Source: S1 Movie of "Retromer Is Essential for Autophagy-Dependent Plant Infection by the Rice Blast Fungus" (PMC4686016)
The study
The authors delete genes for retromer subunits (MoVps35, MoVps26, MoVps29), a protein-sorting complex of endosomes, and test effects on conidia, appressorium development, autophagy and plant infection.

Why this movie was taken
It is the retromer-intact reference for a companion movie of a ΔMovps35 strain. The strain filmed is ΔMoatg8 expressing RFP-MoAtg8 from the native MoATG8 promoter, during infection-related development (conidium, germ tube, appressorium stages; the exact time after inoculation is not given). Red is RFP-MoAtg8, a ubiquitin-like protein used as a marker of autophagosomal structures. Blue is not explained in the caption; it is probably Calcofluor White, which the methods use for cell walls and septa. Single merged panel, live spinning-disk confocal imaging, 100x objective. The printed clock runs from 0.0 to 138.6 s, with about 1.4 s between distinct frames (inferred). Scale bar 10 µm.

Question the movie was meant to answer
Where are the RFP-MoAtg8-labelled structures in the living fungal cells, and how do they behave over time?

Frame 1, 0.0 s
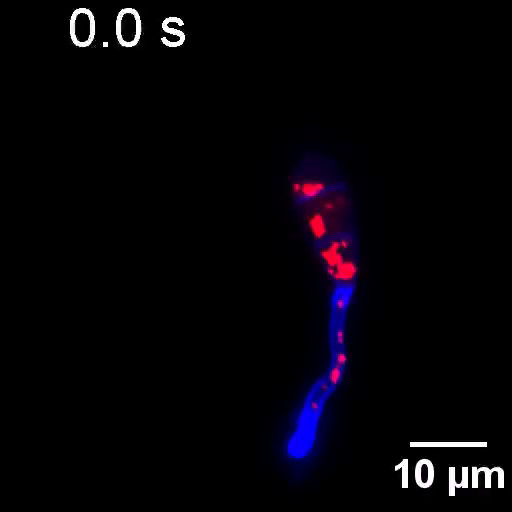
A rice blast conidium has germinated and is building the cell that will attack the leaf. Its three compartments, divided by two septa, show faintly with the probable Calcofluor stain. The end cell has sent out a germ tube about 24 µm long, whose wall stains far more strongly, probably because its newly made chitin is more accessible. The tube tip is only slightly swollen, so this looks like a stage before a mature appressorium.

From other work, the conidium feeds appressorium formation from its own reserves: autophagy breaks down spore contents, and the spore cells eventually die. Atg8, attached to lipid, helps the autophagosome membrane form, and some is carried with the cargo into the vacuole. The tagged copy is the only MoAtg8 here, so no untagged protein competes with it. Retromer is intact, and the movie asks where these structures sit and how they move.

Autophagy appears active along the germling. RFP-MoAtg8 fills large, irregular bodies in all three spore cells, most extensively in the one bearing the tube, while separate puncta line the tube's interior. The puncta are probably autophagosomes or their precursors; the large bodies could be clustered autophagosomes or vacuoles that have received RFP, which saturation and one frame cannot separate.

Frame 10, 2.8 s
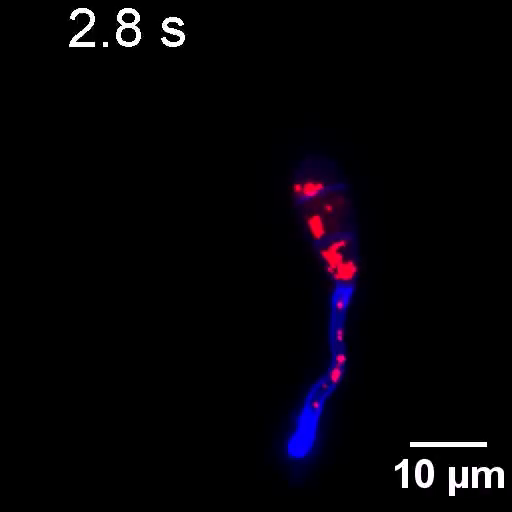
Within the spore, the RFP-MoAtg8 bodies shift and remodel locally, while the tube shows no directed transport. In the tube-bearing cell, a small body beside the septum was separate from the main mass; by 2.8 s a continuous arm of signal reaches it. This could be docking, fusion, or a deformable compartment extending within the focal plane. Saturated signal cannot show whether membranes have joined. In the middle cell, the large body and a small punctum each shift by only about 0.3 µm while the septa stay put, so these are probably small internal movements rather than drift of the whole spore.

Along the germ tube, the puncta keep their order and nearly their spacing. Motor-driven organelles in other filamentous fungi can cover several micrometres in this time, so these puncta are probably jostling in crowded cytoplasm or tethered, at least for now. Whether they deliver cargo anywhere remains open.

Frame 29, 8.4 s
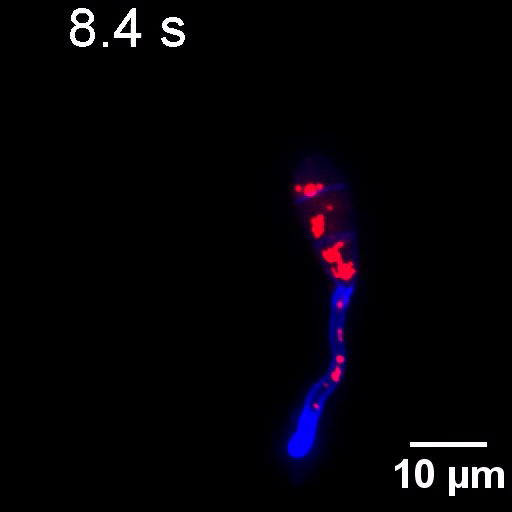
In the end cell away from the tube, the RFP-MoAtg8 signal resolves into separate rounded bodies: the right lobe gradually becomes distinct from the central body, leaving a large one about 1.5 µm across flanked by two smaller ones. The septum also sharpens, so a slight focus change may explain this better than fission. Autophagosomes in yeast are usually under 1 µm, so the large body is more likely a vacuole that has received RFP, or several autophagosomes packed together, although saturation exaggerates its size.

In the middle cell, the large body turns slightly and its edge becomes notched, which fits a cluster. In the tube-bearing cell, the arm toward the septum appears to thin or part around 5.6 s and is joined again by 8.4 s, making changing contact more likely than a completed fusion.

Tube puncta still hold their order. A close pair now looks like one elongated body, but none travels far, which supports confinement over these seconds.

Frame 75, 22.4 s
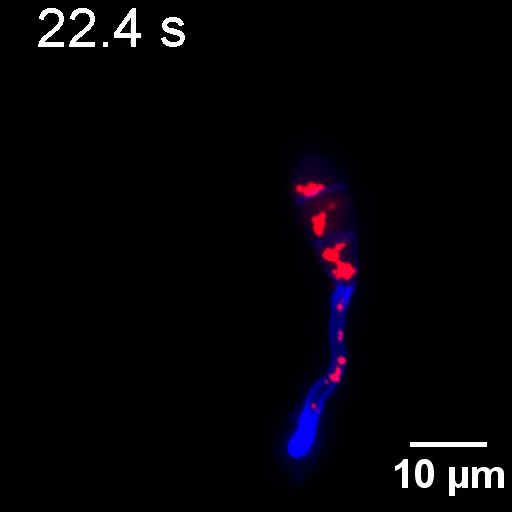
The spore's RFP-MoAtg8 bodies keep changing contacts without settling into new arrangements. In the end cell, the three rounded bodies come back together from about 15 s and form one lobed mass by 22.4 s. The nearby septum stays about equally sharp, which weakens my focus-change explanation and favours small movements of the bodies themselves, perhaps in depth. They may be clustered or tethered vacuoles or autophagosomes; saturation still hides whether any fused.

In the middle cell, the large body loses its notches and shifts about 0.2–0.3 µm away from the tube, while its small punctum becomes fainter and more diffuse, probably by leaving the focal plane. The tube-bearing cell keeps its two-lobed mass and its arm toward the septum.

In the tube, the elongated body again shows two puncta, so the pair had probably not fused. The punctum nearest the spore creeps about 0.2 µm tipward in 14 s and the one before the bend about 0.1 µm, while a small punctum beyond the bend moves about 0.4 µm the other way, up to its larger neighbour. That is too slow to suggest sustained motor runs, and the opposite directions fit confined jostling better than one shared flow.

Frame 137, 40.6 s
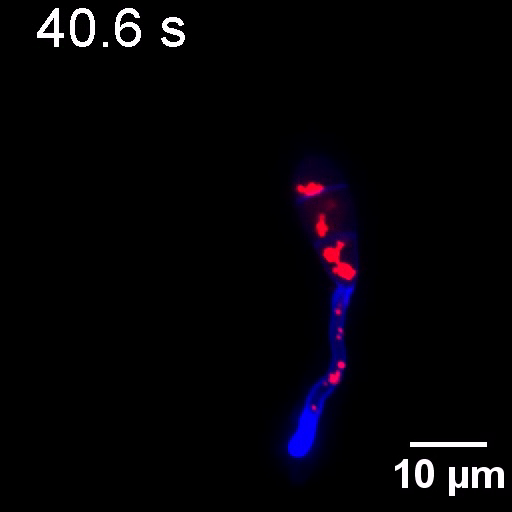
The tube's RFP-MoAtg8 puncta keep creeping tipward, but not as one stream. The punctum nearest the spore and the one just before the bend each advance about 0.5–0.6 µm in 18 s, while the puncta beyond the bend move less. Between them, the close pair parts, and its spore-side member moves about 0.4 µm back toward the spore. The wall stays put, so the structures themselves are moving. Opposite movement among neighbours again argues against uniform cytoplasmic flow; local flow with tethering or brief motor pulls would fit better. Their order still holds, and no delivery is visible.

In the middle cell, the large body narrows into a spindle with a thin extension away from the tube, while the small punctum fades to haze, probably out of focus. In the tube-bearing cell, the lower lobe rounds up, its link to the upper lobe thins, and the arm ends in a knob. These shapes suggest deformable compartments or shifting clusters. The end cell barely changes.

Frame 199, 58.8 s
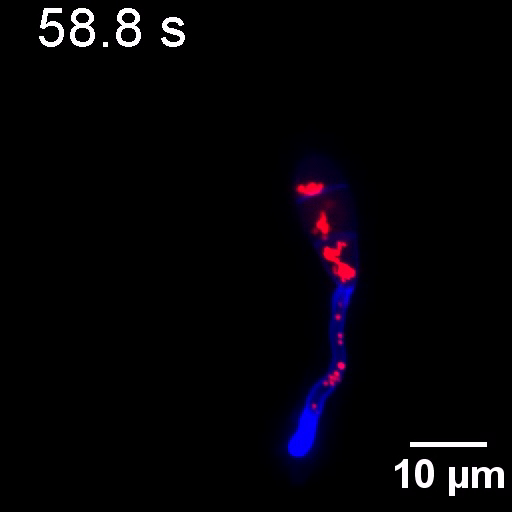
The tube's RFP-MoAtg8 structures are loosening from one another while creeping tipward. Just past the bend, what looked like one large body separates from about 50 s into at least four small puncta, so it was probably a cluster of autophagosomes or precursors. The punctum before the bend barely moves and stays sharp, making a focus change less likely. On the spore side, the first punctum and the close pair all advance about 0.6–0.7 µm in 18 s. The pair briefly merges near 52 s and parts again, while its spore-side member reverses its earlier backward step. Shared local flow with holding near the bend would fit, as would short motor pulls.

In the tube-bearing cell, the lower lobe pushes a small knob toward the tube's mouth from about 52 s, but nothing is seen entering. Its link to the upper lobe broadens again, and the arm bends. The middle cell's body widens, with fainter small bodies appearing beside it, perhaps separating or rising into focus.

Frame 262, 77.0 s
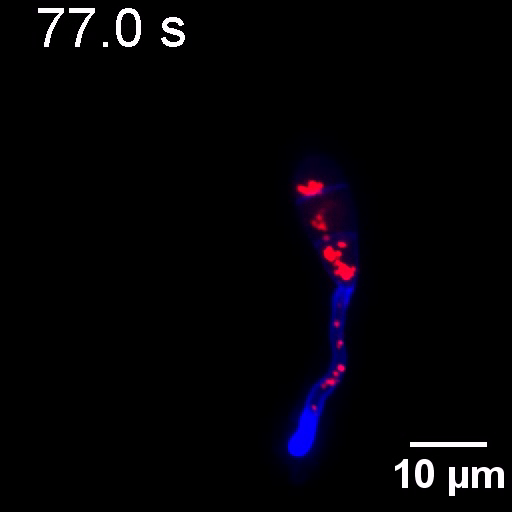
The middle cell's large RFP-MoAtg8 body now proves to be mostly a cluster, coming apart into small rounded bodies. It turns knobby by about 62–67 s. By 77 s several dimmer bodies remain, with one isolated over the tilted septum; it lay beside the cluster before, so it probably belongs to the middle cell. They are probably autophagosomes or small vacuoles loosening from a shared site, rather than one vacuole dividing. The dimming suggests some have left the focal plane; bleaching could contribute.

In the tube-bearing cell, the arm breaks and leaves a small body beside the septum, much as at the start. This favours reversible contact over fusion. The link between the two lobes narrows, and the knob toward the tube withdraws without visibly releasing anything.

In the tube, the bright punctum nearest the spore creeps about 0.8 µm tipward, and the close pair follows and merges into one elongated spot. A fainter punctum behind them hardly moves, and the one at the bend advances only about 0.3 µm. Uneven tethering or short motor pulls therefore fit better than uniform flow.

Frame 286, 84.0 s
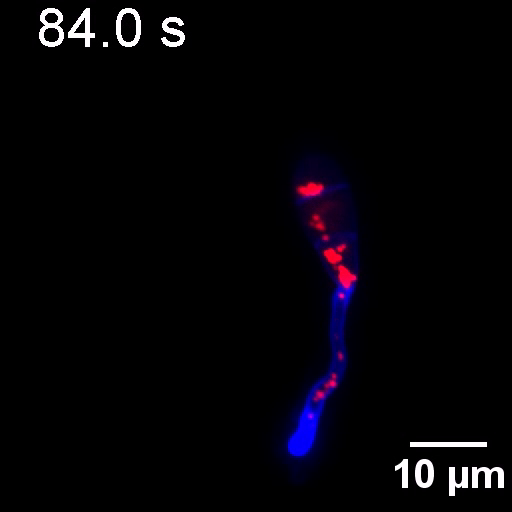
The germling's contents now surge toward the tip, much faster than the earlier creep, and the movement starts at the tip end. Between 78.4 and 79.8 s the leading RFP-MoAtg8 punctum jumps about 0.7 µm toward the swollen tip and those at the bend about 0.4 µm, while the puncta nearer the spore hardly move. These follow from 81.2 s: by 84 s the pair has advanced about 1.5–1.7 µm and what is probably the punctum nearest the spore, now much dimmer, about 2 µm. The leading one has then nearly stalled.

Behind them, the spore cell's lower lobe tapers into the tube mouth, and a punctum first appears just inside the tube at 82.6 s. It was probably released from the lobe or carried past it, although rising into focus could look the same.

The wall, septa and middle cell barely shift, so the whole germling is not drifting, and the tip does not visibly enlarge. Movement shared by cell and tube revives bulk cytoplasmic flow, which I had discounted, but a tip-first start suggests contents drawn toward the tip rather than pushed by the spore. Coordinated motor pulling remains possible. Such flow could carry spore material toward the future appressorium.

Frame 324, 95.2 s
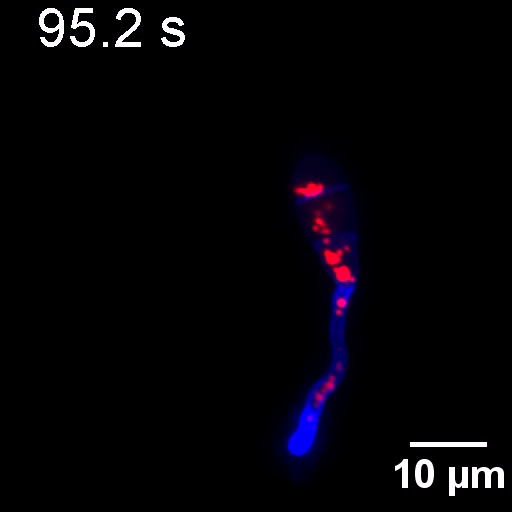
The germling's cytoplasm moves in pulses. After the first surge it drifts back: between 84 and 91 s, the punctum before the bend retreats about 1.3 µm toward the spore. Then, between 91.0 and 92.4 s, it jumps about 3 µm tipward, the puncta at the bend follow by a smaller step, and everything nearly stops again. Shared reversals along the tube now favour pulsed bulk flow, probably driven by small pressure differences, although coordinated motor pulling at such speeds is possible.

The tube-bearing cell passes an RFP-MoAtg8 body into the tube. Its lower lobe pinches into a knob at the mouth by about 90 s. With the pulse, the knob disappears, and a rounded body about 1.2 µm across appears inside the tube, behind what is probably the earlier mouth punctum. The remaining lobe rounds up, making release much likelier than a focus change.

The middle cell's bodies shift only about 0.4 µm toward the tube; dimmer ones appear, probably entering focus.

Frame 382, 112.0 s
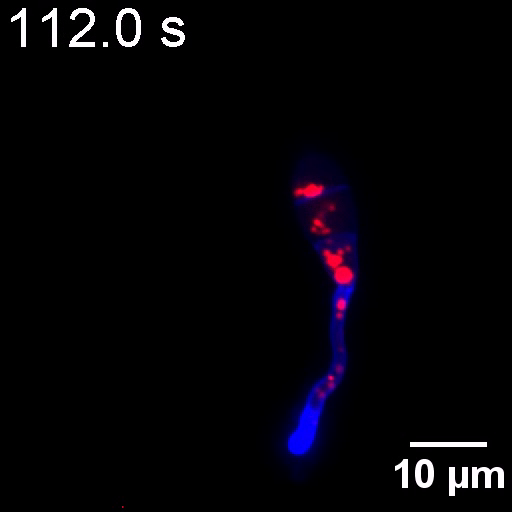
Compartments in the tube are the first to burst. At and just past the bend, neighbouring RFP-MoAtg8 puncta gather after the second pulse into two bright round bodies about 1.1 µm across. Between 103.6 and 105.0 s both dim together and leave smaller spots, while diffuse signal appears in the dark lumen on either side. Soluble RFP probably escaped from small vacuoles; a focus change would not fill the lumen. The diffuse signal beyond the bend then fades, and the leading punctum, which slips back about 0.9 µm, is gone by 112 s.

In the tube-bearing cell, the lower lobe relaxes into a smooth sphere about 2.3 µm across. Its side knob shrinks from about 104 s and is gone by 109 s, probably a small body fusing with the lobe or an outpouching drawn back, although slipping behind the saturated lobe could look the same. Such roundness favours a single vacuole that has received RFP. The upper lobe becomes Y-shaped as a small body appears on its flank, so it may still be an assembly.

The released body creeps about 0.5 µm tipward with its small neighbour until 109 s, then both slip back a little. The middle cell's bodies loosen into a dim, ring-like group, possibly around an unlabelled organelle.

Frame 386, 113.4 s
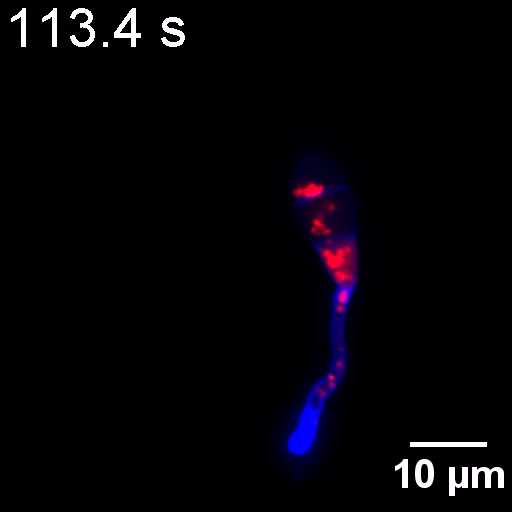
The tube-bearing cell's large vacuole has apparently ruptured. Within one 1.4 s interval the smooth RFP-MoAtg8 sphere is lost, leaving irregular remnants, while diffuse signal fills much of that cell. Focus drift would not spread signal this way, and a soluble RFP or RFP-MoAtg8 could diffuse across so small a cell in about a second. This supports a single fluid-filled vacuole, so its earlier rounding, which I called relaxation, was probably swelling under tension.

The haze stops near the septum and the middle cell stays dark, so exchange through any septal pore must be blocked or slow. The upper lobe survives, suggesting separate membranes.

In the tube, the released body and its neighbour recoil about 0.8–1.0 µm toward the spore and the punctum before the bend about 0.6 µm, while those beyond barely move. A local pressure change probably drew cytoplasm back.

Rupture would release hydrolases and might begin this cell's death, but light damage is also possible.

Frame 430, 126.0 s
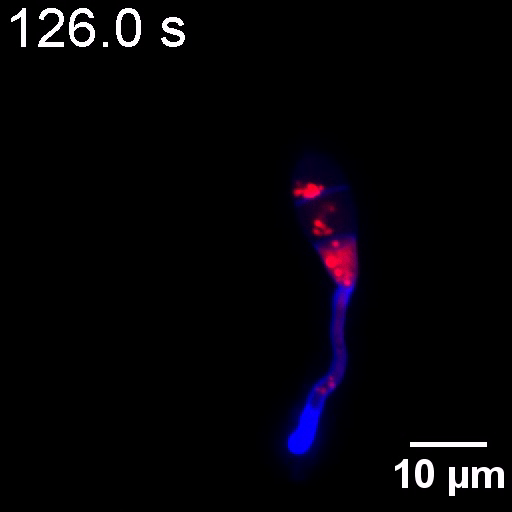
The tube-bearing cell is losing the separation between vacuole contents and cytoplasm. Its haze brightens mostly in the first 5 s, then levels off, while the irregular upper mass shrinks to a few rounded bodies, the largest about 1.4 µm across. More compartments have therefore probably leaked or burst, so the upper lobe I called a survivor only partly survived. The remaining spheres may be intact vacuoles or resealed fragments.

Stronger haze fills the tube up to the bend but not beyond, where packed bodies or an unseen barrier may stop it. The released body and its neighbour have left the tube by 116 s, probably pulled back into the cell, although either could have burst at the mouth. The punctum before the bend retreats another 0.9 µm by 114.8 s and is then lost. A pressure drop in the spore cell would explain this retreat. Puncta just beyond the bend soon hold still, so they are probably anchored.

The probable Calcofluor signal inside this cell rises by about a fifth and not in its neighbours, so its plasma membrane may be letting dye in, although RFP stays within the wall. The dark middle cell shows that the septum still isolates its neighbour. A small body over the septum brightens and drifts about 0.6 µm toward the septum's centre.

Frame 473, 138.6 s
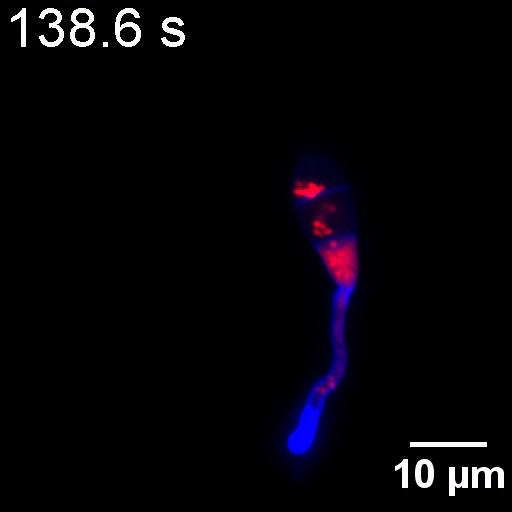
The tube-bearing cell's remaining large compartments now fail too. Its largest sphere loses its outline between about 127 and 130 s, and by 138.6 s the smaller ones have blended into a mottled haze. The spheres I thought might be intact or resealed therefore did not last. Successive rupture is likeliest, although bright haze could hide a few small bodies. The mottling probably marks organelles that exclude the soluble signal. One clear small body persists at the middle of the septum, but it has sat over the septum since before the rupture and probably came from the middle cell, so it is not a clear survivor.

The stain inside this cell is now about a third stronger than before the rupture, and its septum brightens too, while its neighbours stay the same. Dye entering a leaky cell fits; new wall material is possible. The middle cell stays dark around its ring-like cluster, and small bodies separate or enter focus beside the end cell's mass. Puncta beyond the bend stay in place, with no renewed surge.

Programmed death could look like this, but in other work it starts in the spore cell farthest from the appressorium (PMC12089313). Here the cell bearing the tube fails first, which makes light or dye damage at least as likely. Because retromer is intact here, its loss is not required for such a collapse, though this is one germling.

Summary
A germinated rice blast conidium appears to be recycling its contents while its germ tube builds an appressorium; from other work, autophagy supplies that growth. RFP-MoAtg8 marked large bodies in all three spore cells and puncta along the tube, probably vacuoles that had received RFP and autophagosomes or their precursors.

Until about 77 s the bodies changed contacts, the middle cell's large body loosened into a cluster, and tube puncta crept unevenly, mostly tipward. From about 80 s the tube-bearing cell and its tube moved in pulses. The first surge began at the tip end and ended by 84 s, contents drifted back, and a second pulse at 91.0–92.4 s carried a body from spore to tube, probably by bulk flow.

Two round bodies at the tube's bend burst first, between 103.6 and 105.0 s, leaving diffuse signal in the tube. By 113.4 s the spore cell's smooth sphere was lost too and haze filled that cell, as expected for vacuole rupture. The delivered body left the tube by 116 s, and the cell's other large compartments disappeared by 138.6 s. The middle and end cells kept theirs.

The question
The movie answers partly. Location is clear: at 0.0 s RFP-MoAtg8 labels large bodies in every spore cell and puncta along the tube, with none resolved in the swollen tip. Behaviour is clear within one focal plane: local remodelling and creep (0.0–77.0 s), pulsed movement with reversals (80–95 s), then abrupt loss of compartments in the tube (105 s) and the tube-bearing cell (113.4–138.6 s). The last phase may be damage rather than normal behaviour.

The identity of the structures stays open, because saturation hides membranes and no vacuole or endosome marker is present. No autophagosome is seen forming or unambiguously fusing with a vacuole. One germling cannot show what is typical with retromer intact, and it says nothing about retromer's location.

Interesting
1. Compartments burst within single 1.4 s intervals, first in the tube and then in the spore cell. I am fairly confident of rupture, but not of its cause. Programmed death normally starts in the spore cell farthest from the appressorium (PMC12089313), whereas here the tube-bearing cell fails first. In the companion ΔMovps35 movie the same cell's bodies also join into one, which reaches into the tube and dissolves between about 136 and 144 s. A shared cause such as illumination or dye is therefore plausible, and retromer is not needed for the collapse. Varied light dose, unstained germlings, a vacuole-membrane marker and a viability dye would test this.

2. Diffuse signal did not reach the middle cell, and the later haze stopped at the bend. In another fungus, laser-ruptured cells are sealed off by Woronin bodies within seconds (PMC5656841). I am confident of the confinement, but not of plugging, since the pore may have been closed already. The probable Calcofluor signal rose by about a third in the collapsing cell alone, which may report a leaky plasma membrane. Photoactivated cytosolic GFP before and after laser-induced rupture, with and without Hex1, would test plugging.

3. Pulses preceded the first rupture by about 13–25 s, so pressure instability might precede rupture. Shared reversals make flow likely, and the tip-first start suggests contents were drawn toward the tip; the link to rupture is speculative. Tracking inert particles in many germlings, with osmotic shifts and microtubule or actin inhibitors, would separate pressure from motors.

